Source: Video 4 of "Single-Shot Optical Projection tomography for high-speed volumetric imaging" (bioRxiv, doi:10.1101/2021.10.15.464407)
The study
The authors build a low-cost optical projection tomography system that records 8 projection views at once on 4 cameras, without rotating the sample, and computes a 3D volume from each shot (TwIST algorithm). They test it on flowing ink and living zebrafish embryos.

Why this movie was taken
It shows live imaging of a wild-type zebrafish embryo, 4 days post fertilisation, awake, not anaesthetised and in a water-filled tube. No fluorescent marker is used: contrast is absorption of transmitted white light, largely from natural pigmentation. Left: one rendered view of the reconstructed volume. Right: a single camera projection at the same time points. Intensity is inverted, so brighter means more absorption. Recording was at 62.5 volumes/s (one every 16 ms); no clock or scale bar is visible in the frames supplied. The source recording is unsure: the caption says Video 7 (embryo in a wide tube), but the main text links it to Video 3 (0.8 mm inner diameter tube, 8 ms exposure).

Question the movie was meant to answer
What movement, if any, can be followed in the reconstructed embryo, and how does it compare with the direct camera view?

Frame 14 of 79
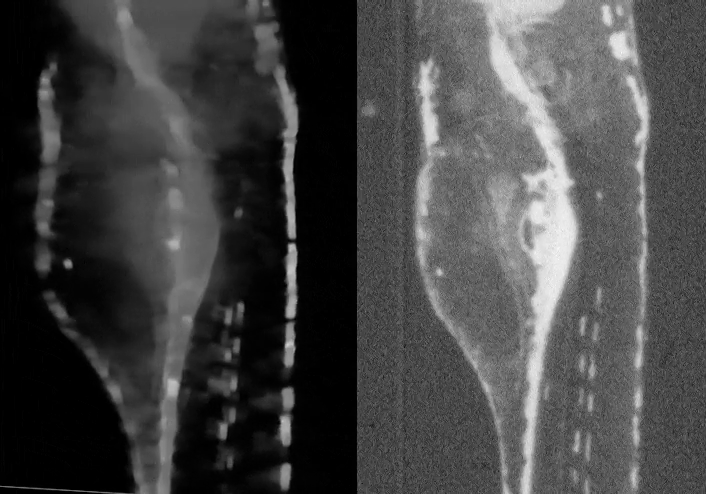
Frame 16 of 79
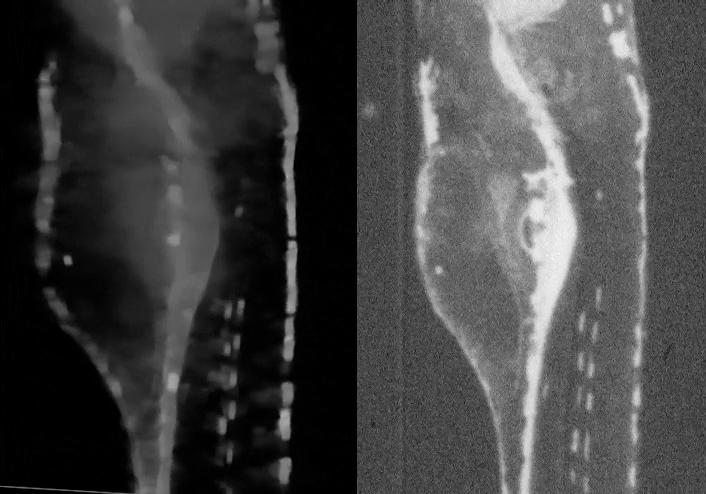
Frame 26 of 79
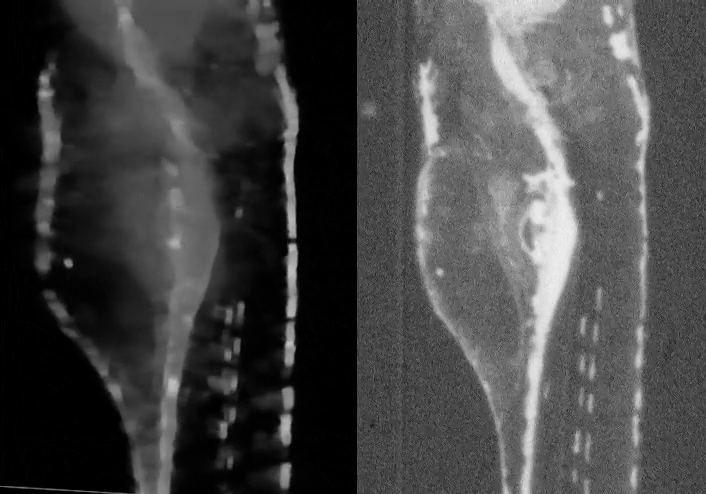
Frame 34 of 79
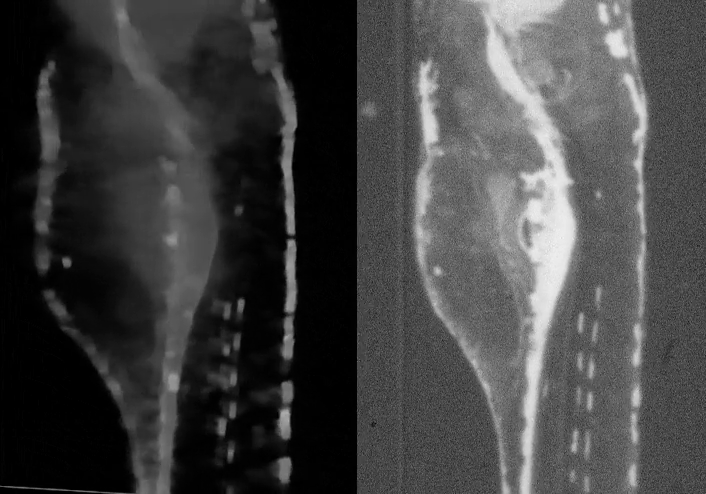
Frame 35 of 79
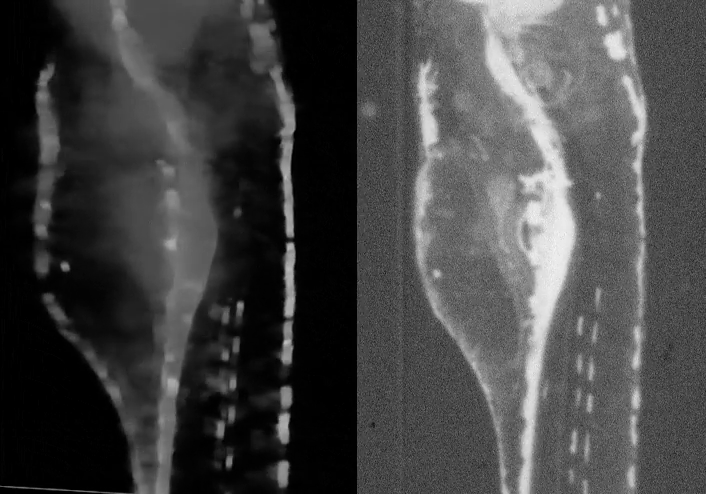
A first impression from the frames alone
Label-free volumes carry an ordered atrium-ventricle-outflow cycle. Seen: according to the frame-by-frame notes, a rounded patch pales from frames 14, 38 and 62 while the adjacent area darkens, and a more headward spot darkens afterwards. The ventricular change also appears in the reconstruction. Known: larval hearts beat two to three times a second and haemoglobin absorbs light. Inference: blood volume, not pigment, supplies the signal, giving about 0.38 s per beat and about 0.11 s from atrial onset to the start of ventricular emptying. The background names only natural pigmentation as the main source of contrast, so an intrinsic blood signal in a computed volume would extend what the method can measure.

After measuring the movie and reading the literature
Unlabelled fish heartbeat visible chamber by chamber
In one unlabelled, awake zebrafish larva, the upper heart chamber, the lower chamber and the outflow darken in turn in all three beats recorded, in both the camera view and a side-on render of the computed volume: an ordinary heartbeat that the authors mention but do not measure.

What could not be shown comes first. Whether blood supplies the contrast needs coloured light, larvae without red cells or a stopped heart, none available. Whether the beat is resolved in depth was tested once, in Video 3's replay of the same recording, and failed: it appears in 2 of 2 side-on viewpoints and 0 of 2 viewpoints at 90 degrees. Pigment overlying the heart or poor depth resolution would both explain that.

The sequence itself is real. Once the body is registered without using the heart, periodic change is left in one heart-shaped cluster in front of the yolk. Camera and render share a period of 23.8 frames, 0.381 s or 2.63 Hz. In 3 of 3 beats in each panel, the atrial patch falls, the headward spot rises, then the ventricle falls; in the camera view at frames 16.1, 21.9 and 24.3 of the first beat, and likewise in the next two. Controls are flat, and bulk motion predicts 0.19 grey levels where 11 to 14.5 are seen. The render follows the camera (correlations 0.82, 0.93, 0.77), though its outflow signal is weak and its atrial trace ragged.

This is an ordinary heartbeat in one larva. The rate is normal (established knowledge), and the atrium-to-ventricle delay of about 0.13 s matches the 0.12-0.15 s measured in unlabelled larvae at three days. Chamber names are inferred from position and order.

Blood as the contrast is the better guess, not a result. In the camera view atrial loss equals ventricular gain, and a separate spot darkens as the ventricle empties. But the render shows no such balance, and camera ventricular emptying does not balance either. Opaque moving wall remains possible, and one bright-field study explains similar signals that way. White light on monochrome cameras cannot single out haemoglobin.

The paper says the beating heart can be seen in the reconstruction and made this movie to show it. I found no trace, rate or chamber order in its text, supplement or Figures 6 and 7, and it names only pigmentation as contrast. The nearest paper opened, PMC8533103, already separates atrium and ventricle without label in two dimensions. What remains is a small extension: beat-by-beat order in side-on renders of ungated absorption tomography, with no independent repeat, since Videos 5 and 7 do not allow the test. The next step is to measure the three regions in orthogonal slices of the original volumes.

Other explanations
1. Moving opaque muscle wall supplies most of the signal (about 35%). For: PMC6333808 attributes bright-field heart oscillations to wall more opaque than background; balance of loss and gain fails in the render. Against: balanced camera transfer and the remote outflow spot that fills later; neither decisive. 2. Whole-body motion sweeping pigment through the regions (<1%): predicted 0.19 against 11-14.5 grey levels, controls flat. 3. Lamp flicker, compression or repeated frames (<1%): opposite phases in neighbouring regions, flat background, no duplicates. 4. Reconstruction smears the signal along the line of sight, so the render adds no depth information (about 50%): 0 of 2 views at 90 degrees show the beat; occlusion by pigment or skin in those renders explains this equally well. It cannot create the beat, which the camera panel shows. 5. Red-cell scatter or refraction instead of haemoglobin absorption (about 25% overall): not testable here.

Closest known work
Nearest: PMC8533103 (opened): transmitted-light video of unlabelled larvae, separate atrium and ventricle intensity traces said to follow filling with blood, A-V interval about 0.12-0.15 s at 72 hpf. Same chamber order and delay; differs in being 2D, with no outflow region or tomography in the passages read. PMC6333808 (opened): bright-field oscillation gives heart rate, attributed to wall movement; 2D, one region. PMC8589177 (opened): label-free phase signals from atrium, A-V canal and ventricle at 48 hpf; not volumetric. PMC9719527 (passages opened): label-free heart rate and vessel maps from periodic intensity; 2D. PMC4352980 (opened): bright-field tomography of living unstained zebrafish; passages read show anatomy and development, not the beat. PMC4550250 (opened): reduced-projection TwIST OPT of living zebrafish, static. PMC8284633 (abstract only): 200 volumes/s myocardium and blood cells by fluorescence methods. Left as new: chamber and outflow order followed beat by beat in side-on renders of ungated single-shot absorption tomography, in one animal.

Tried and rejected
Bulk motion, flicker, duplicate frames and clipping were tested and rejected as sources. The first phase map has the sign of phase reversed; peak times were recomputed in a check. Whole-heart summed signal is 27% (camera) and 41% (render) of mean local amplitude: much, not all, cancels, which does not separate blood from wall. Conservation of signal between chambers as proof of blood was rejected: it holds for two of three camera transitions and none of three in the render. The 90-degree views of Video 3 were searched twice, the second time with a looser threshold, without result; the same test found 187-294 and 142-265 pixels in the side-on views. One tracking call failed and was rerun; static specks were too noisy to say whether the 20 Hz jitter is animal or apparatus.

